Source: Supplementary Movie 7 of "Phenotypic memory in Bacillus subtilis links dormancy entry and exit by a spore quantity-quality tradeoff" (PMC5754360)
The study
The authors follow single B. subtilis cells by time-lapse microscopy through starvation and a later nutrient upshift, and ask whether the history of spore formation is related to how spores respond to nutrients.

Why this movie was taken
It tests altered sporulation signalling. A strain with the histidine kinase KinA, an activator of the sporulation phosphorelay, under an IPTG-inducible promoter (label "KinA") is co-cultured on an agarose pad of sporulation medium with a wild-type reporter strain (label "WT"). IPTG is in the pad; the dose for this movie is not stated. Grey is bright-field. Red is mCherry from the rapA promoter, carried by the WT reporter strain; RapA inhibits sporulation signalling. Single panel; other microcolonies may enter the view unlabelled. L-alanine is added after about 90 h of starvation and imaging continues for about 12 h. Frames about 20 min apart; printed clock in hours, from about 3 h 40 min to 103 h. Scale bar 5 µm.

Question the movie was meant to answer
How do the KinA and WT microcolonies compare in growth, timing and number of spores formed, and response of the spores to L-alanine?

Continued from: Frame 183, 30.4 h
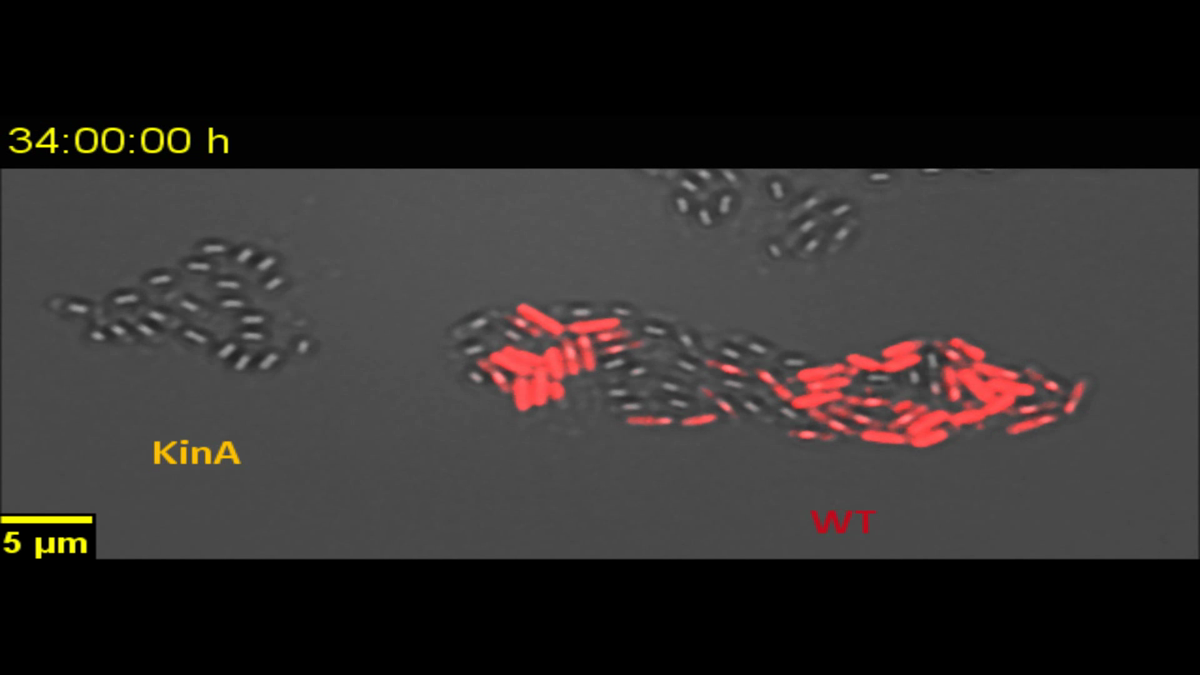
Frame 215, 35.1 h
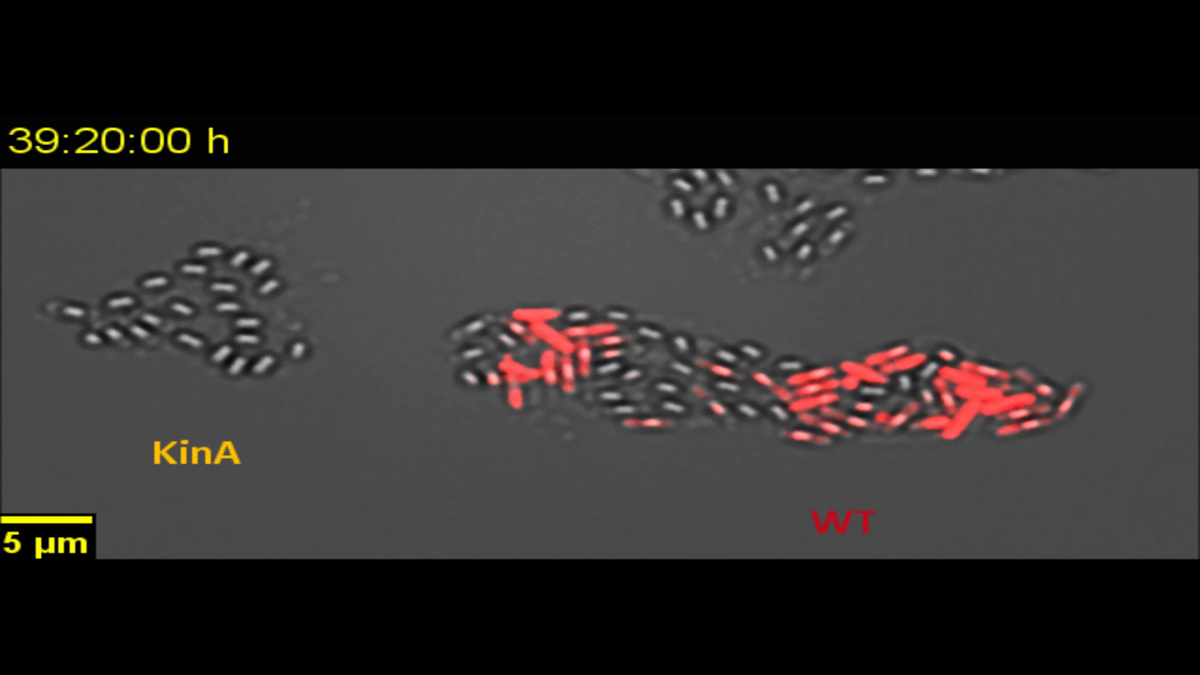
The rapA-expressing WT cells are now leaving the vegetative state faster than they replace themselves, by both lysis and late sporulation. In the cluster away from KinA, a bright upper-edge rod is gone by 35:00, and two lower-edge rods vanish one after another between 36:40 and 38:20. Such all-or-none loss points to envelope rupture, perhaps from autolysins or prophage; the movie cannot say which. The rod beside that gap swings outward, probably because its neighbours no longer hold it or because cells behind it push. The cluster nearest KinA also loses several packed lower rods, mostly by 36:40.

Other cells differentiate. Stacked rods in the inner part of the far cluster, and a pair on its upper edge, were uniformly bright at 34:00 but narrow and reveal pale refractile bodies by 38:20. Sharper focus at 39:20 helps, but the trend precedes it. RapA-expressing cells thus keep adding late spores, many still mCherry-tinted.

KinA spores persist without clear gain or growth.

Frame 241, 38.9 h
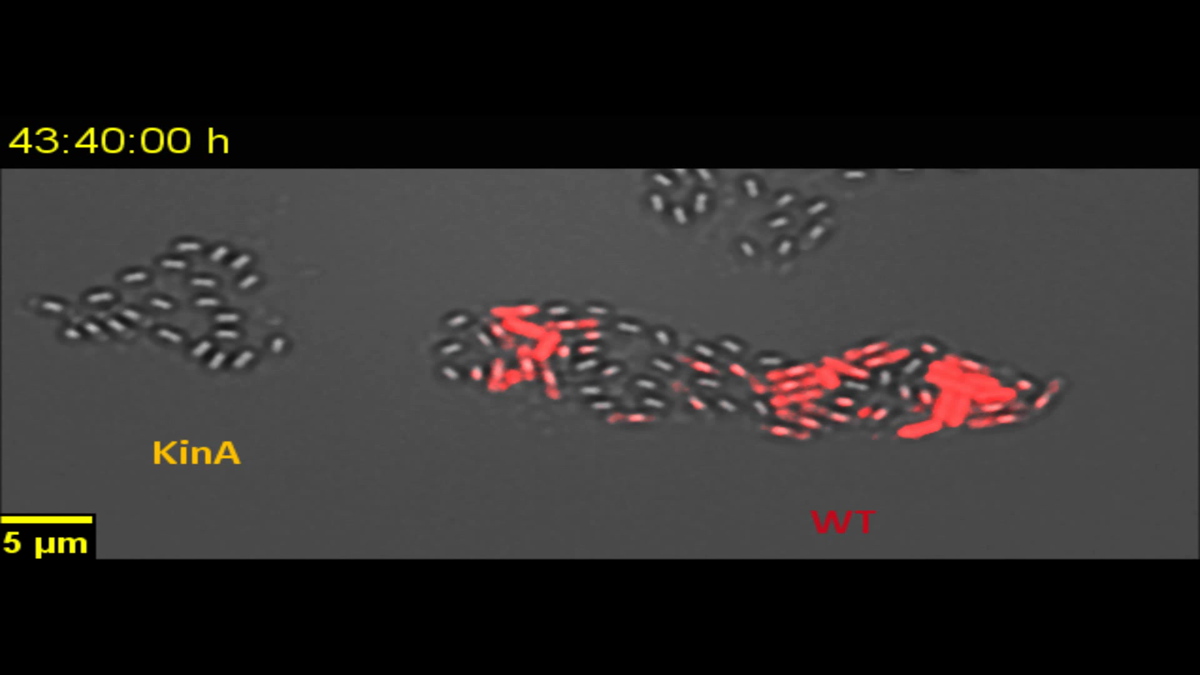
A few rapA-expressing WT cells are still growing and dividing while their neighbours finish sporulating. In the cluster away from KinA, the oblique lower-edge rod is one cell at 40:00, but by 41:00 it has become an upright part and a flatter one bent along the edge, probably daughters folding at a septum as they push on packed spores. The upright part then broadens into side-by-side rods, and the edge rod lengthens outward by 43:40, although saturated mCherry hides exact cell boundaries. So my note that losses outpace replacement does not hold in this spot. Nutrients released by lysed neighbours may support this growth, but that is a guess.

Around them, several stacked rods lose mother-cell mCherry, leaving narrow tinted refractile bodies, as expected for late sporangia. In the cluster nearest KinA, one lower-edge rod disappears by 40:00, probably through lysis, while an interior rod enlarges.

KinA spores persist without growth or clear gain.

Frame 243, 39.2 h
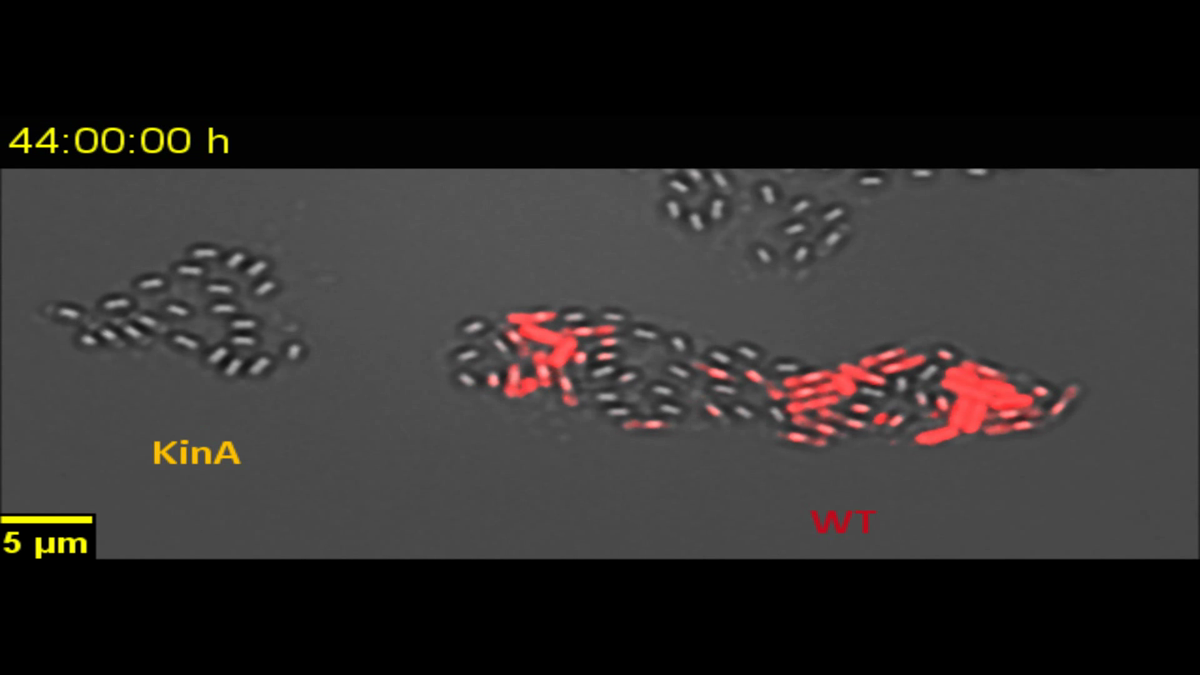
Nothing measurable changed in either strain over these 20 minutes, as expected for starved cells whose doubling and spore maturation take hours. In the WT cluster away from KinA, the rapA-expressing rods that were recently growing keep their number and arrangement. The rod bent along the lower edge does not measurably lengthen, and no bright cell disappears, so lysis there is episodic rather than steady.

The late sporangia also hold their stage. The upper-edge pair still shows refractile forespores beside mCherry-positive mother-cell compartments, while other tinted refractile bodies nearby have little or no labelled cell around them. These are probably earlier and later points of the same process, with mCherry made before or during sporulation remaining in the spore as the mother cell deteriorates.

KinA spores stay refractile and unchanged in number, with no sign of germination before L-alanine. All colonies shift together, so that movement is stage drift.

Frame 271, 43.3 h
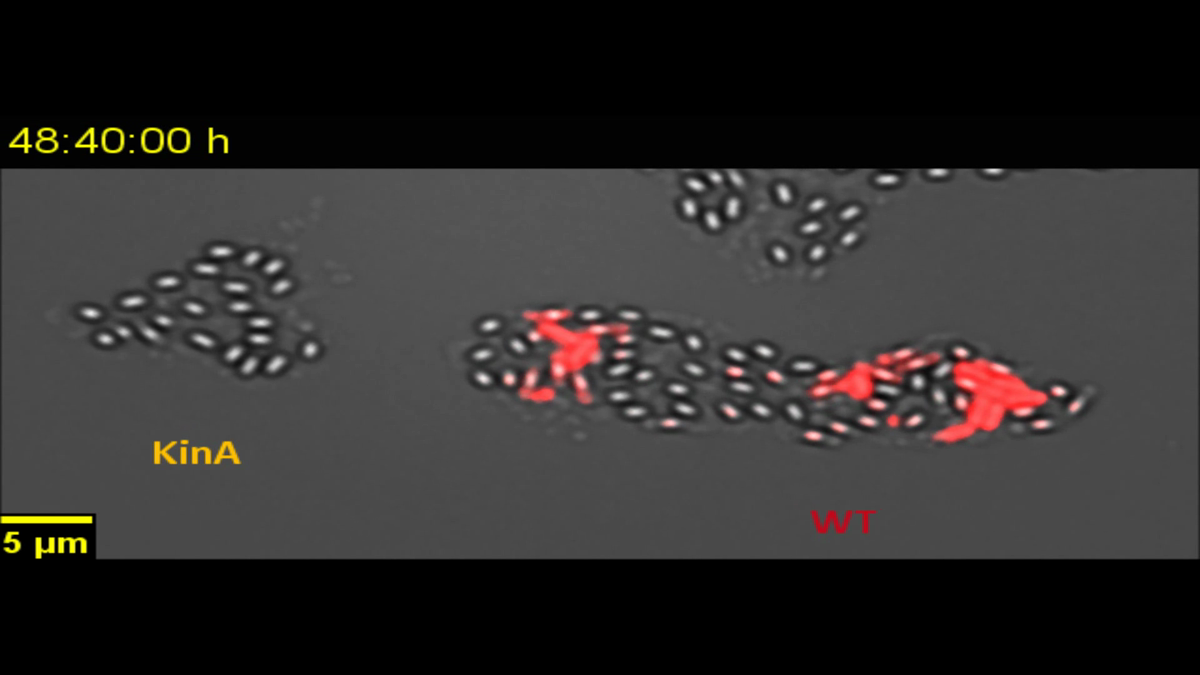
Late-sporulating WT cells are finishing the program: their mother cells break down and leave individual spores, much as the early KinA sporangia did roughly a day before. On the lower edge of the cluster away from KinA, mCherry-positive mother-cell compartments fade and are gone by about 47:00, while refractile forespores stay behind, still tinted. The stacked rods beside them follow between 47:00 and 48:40, cell by cell. In B. subtilis, sporulation-specific autolysins open the mother-cell wall, which is probably the process here. Persistence of the tint supports the idea that these spores enclose mCherry made before or during sporulation, a trace of their rapA-expressing past.

Some cells remain outside this wave. The brightest rods in both clusters persist without clear division, and one inside the former stack stays strongly mCherry-positive, perhaps swelling or turning as its neighbours vanish. The upper-edge sporangia dim but keep labelled mother-cell material.

KinA spores do not change in number, and none loses refractility.

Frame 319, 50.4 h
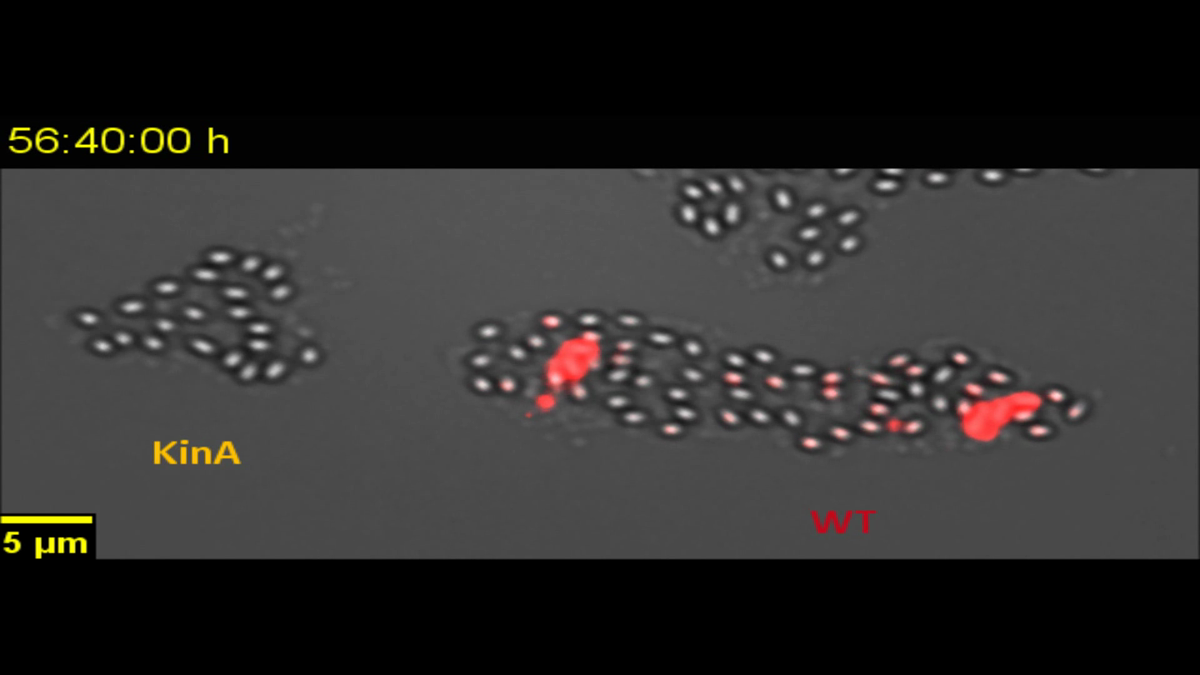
The rapA-expressing WT population is collapsing to two small groups of cells as lysis runs alongside mother-cell breakdown around late spores. In the cluster away from KinA, the lower-edge rod that was dividing at about 41 h vanishes by 51:20, leaving only a faint trace, so its renewed growth was temporary. The strongly mCherry-positive cell in the former stack disappears by 52:40 with no obvious spore. Both losses look like envelope rupture.

The nearby upper-edge sporangia instead lose mother-cell mCherry gradually, mostly by 52:40, and leave tinted refractile spores. Several bright upper rods of the remaining block go by 54:00, exposing a tinted spore whose mother-cell remnant is gone by 56:40. Nearest KinA, outer cells are similarly lost, leaving a tinted spore on the upper edge.

One late sporangium fails. On the lower edge of that cluster a forespore still refractile at 51:00 turns grey by 51:20, as its mother cell loses most of its mCherry, and only patchy fragments remain. It probably collapsed, or rehydrated, before it was fully protected.

The survivors look smoother and rounder at 56:40, but softer focus makes swelling uncertain. Refractile bodies do not otherwise change in number: the KinA spores are constant, and WT is releasing forespores made earlier rather than making new ones.

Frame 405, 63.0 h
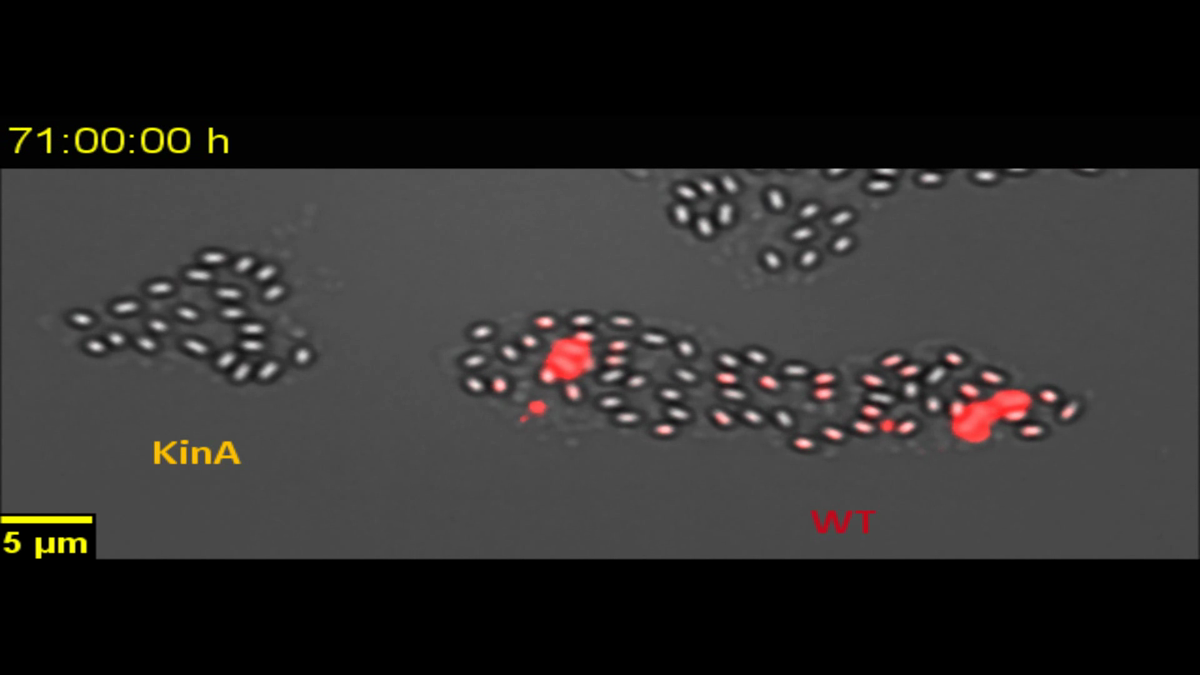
Both strains have settled into a nearly static, spore-dominated state. In the WT cluster nearest KinA, the block of rapA-expressing cells loses mCherry from its lower edge, mostly by 61:40, and tinted refractile spores stand clear there. This probably completes mother-cell breakdown, though sharper focus helps expose them. The remaining cells then hold their arrangement to 71:00, as does the group at the far end, with no clear growth, division or lysis. The rounding I noted at 56:40 was probably blur, since it does not progress once focus improves.

Retained mCherry shows these cells have kept a protein-holding envelope, but because mCherry is stable it does not prove current rapA transcription or viability. Small bright, non-refractile bodies outside the nearer group also persist, perhaps sealed cell remnants.

Released spores in both strains stay refractile, as expected without germinant. Before L-alanine, KinA has a little over twenty spores and WT more than twice as many, matching KinA's earlier commitment from a smaller colony.

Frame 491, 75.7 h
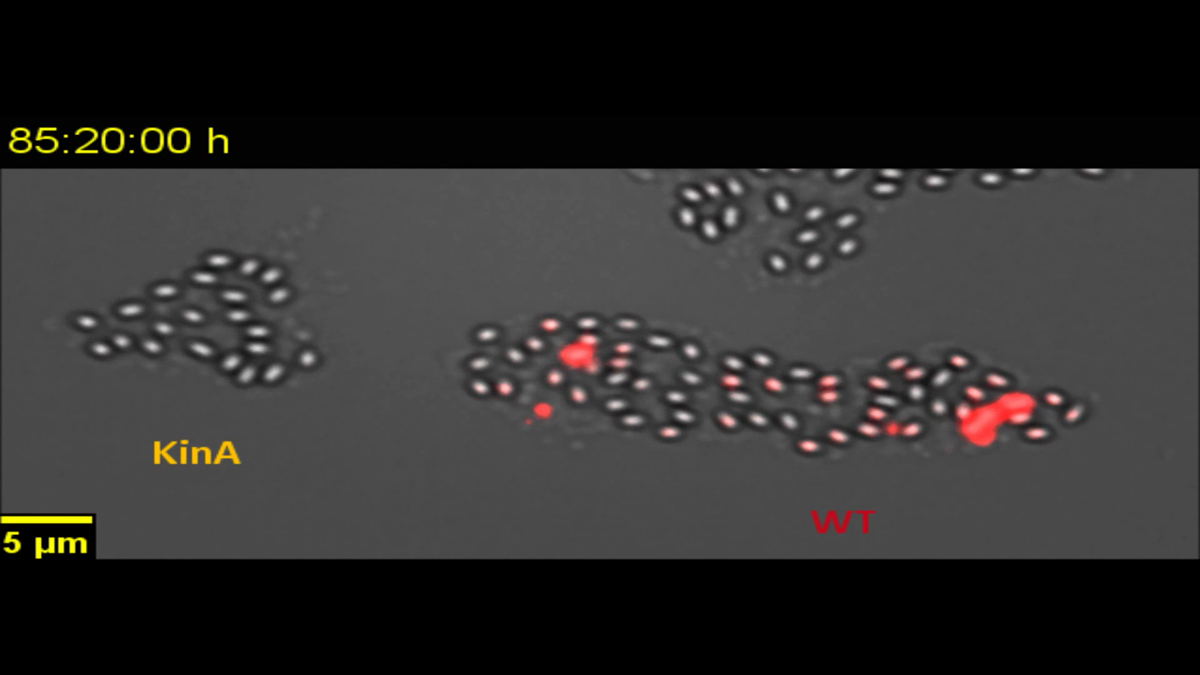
One of the last two rapA-expressing WT groups shrinks again, while nearly everything else in both strains stays dormant. In the cluster nearest KinA, the lower part of the bright block, probably one or two rods, is still mCherry-positive at 74:00 and gone by 74:20. Such abrupt loss suggests envelope rupture. The tinted bodies on either side were already there, and no new refractile spore appears in the gap, so lysis is more likely than late sporulation. The remaining upper cell then keeps its mCherry and position to 85:20. The quiet period to 71:00 was therefore a lull between losses, not a stable survivor state.

The far group shows no clear growth, division or loss. Its cells have kept their envelopes, though whether they could still grow is unknown.

WT spores keep their mCherry tint, as expected if the reporter sits inside a dormant spore. KinA and WT spores remain refractile with no clear change in number, so I see no spontaneous germination before L-alanine. The duller look at 83:00 affects all colonies together and is focus.

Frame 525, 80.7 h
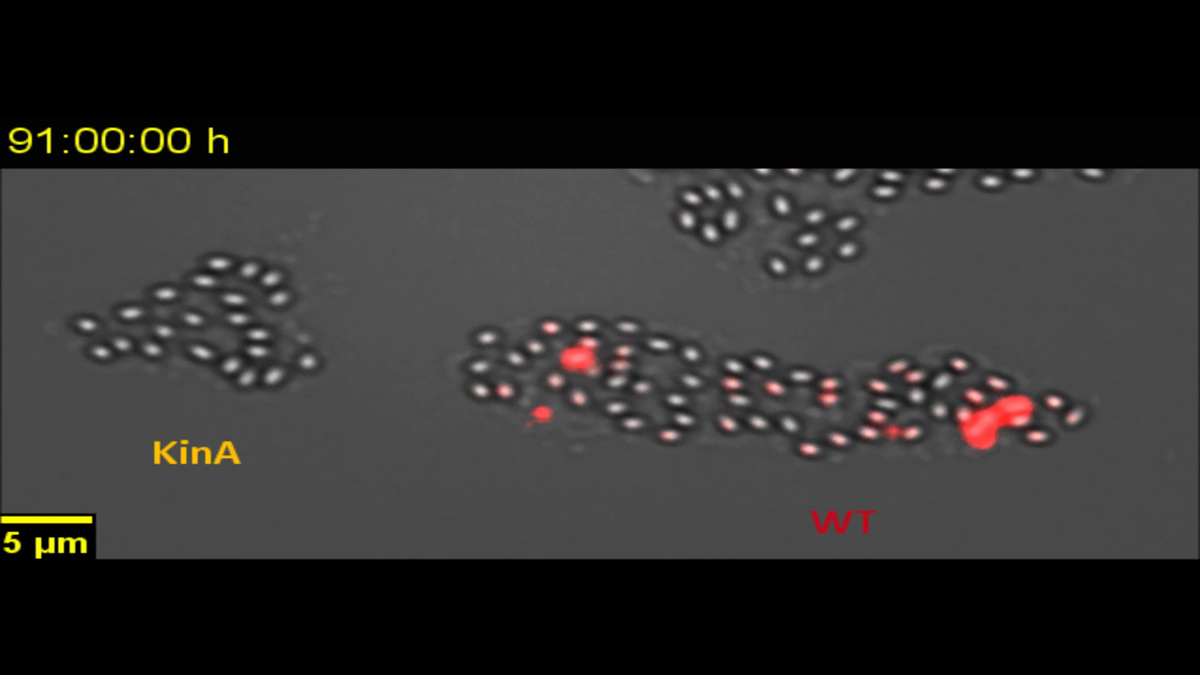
Both strains stay dormant up to about the time L-alanine is due, so these hours serve as the baseline for germination. From 85:20 to 90:00 the KinA and WT spores keep their number, positions and refractility, as expected while the core remains dehydrated and GerA has no ligand.

At 91:00 spores look duller in all three colonies at once, and the small mCherry-positive remnant among the far WT spores blurs too, so this is mainly defocus. Germinating spores would be expected to turn dark one by one as they release dipicolinic acid and take up water, and none clearly does. The alanine may not yet have been added or reached them, or the spores may still be in the lag before that release; the movie cannot separate these.

The last strongly mCherry-positive WT cells neither grow nor lyse, and many WT spores keep their tint, so reporter made before dormancy is still present as the nutrient test begins.

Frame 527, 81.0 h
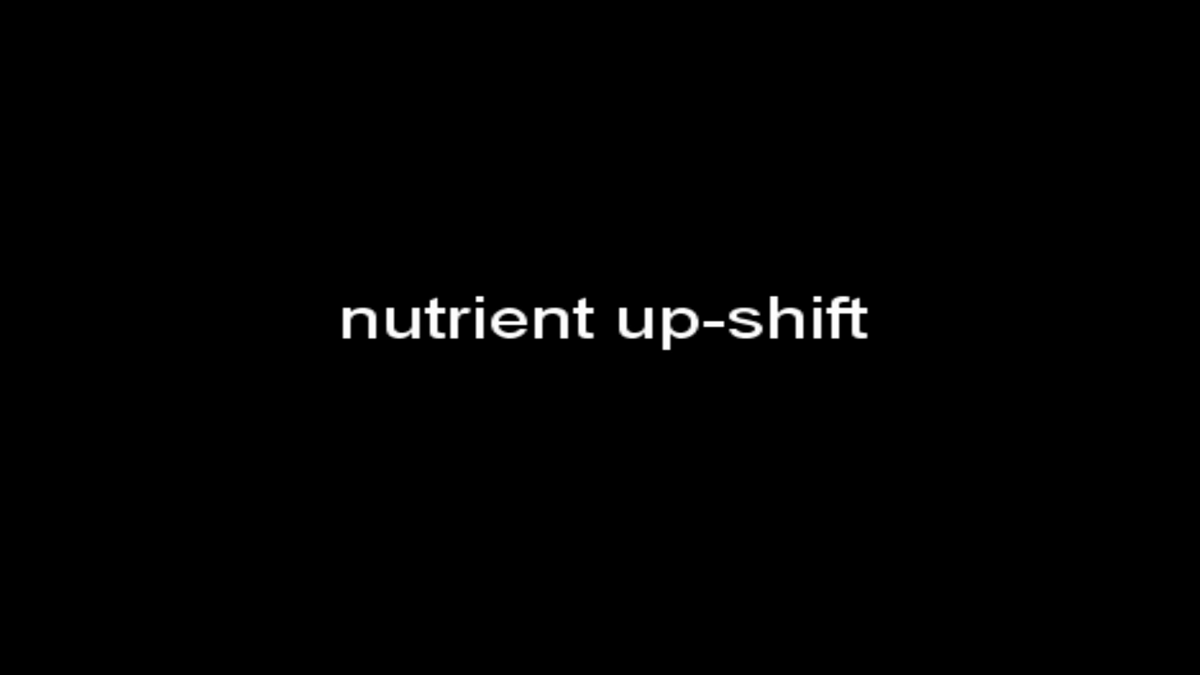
The spores now meet L-alanine, but this frame is a title card announcing the nutrient upshift, so no cell can be followed and no response is seen yet. The card falls after 91:00, so that frame probably shows the last state before alanine. This makes the germination lag I suggested there unnecessary: the spores were most likely still dormant.

In B. subtilis, L-alanine diffusing into a spore binds GerA in the inner membrane. Ions and then calcium-dipicolinate leave, the cortex is degraded and the core takes up water, so refractility is lost. Outgrowth into a rod is a separate, slower step that needs metabolism and biosynthesis.

The spores enter this test with different histories: KinA's are few and mostly early, whereas WT's are more numerous and of mixed age, with the mCherry-tinted ones mainly late. Useful comparisons are therefore the fraction germinating and the fraction growing out, by strain and by tint.

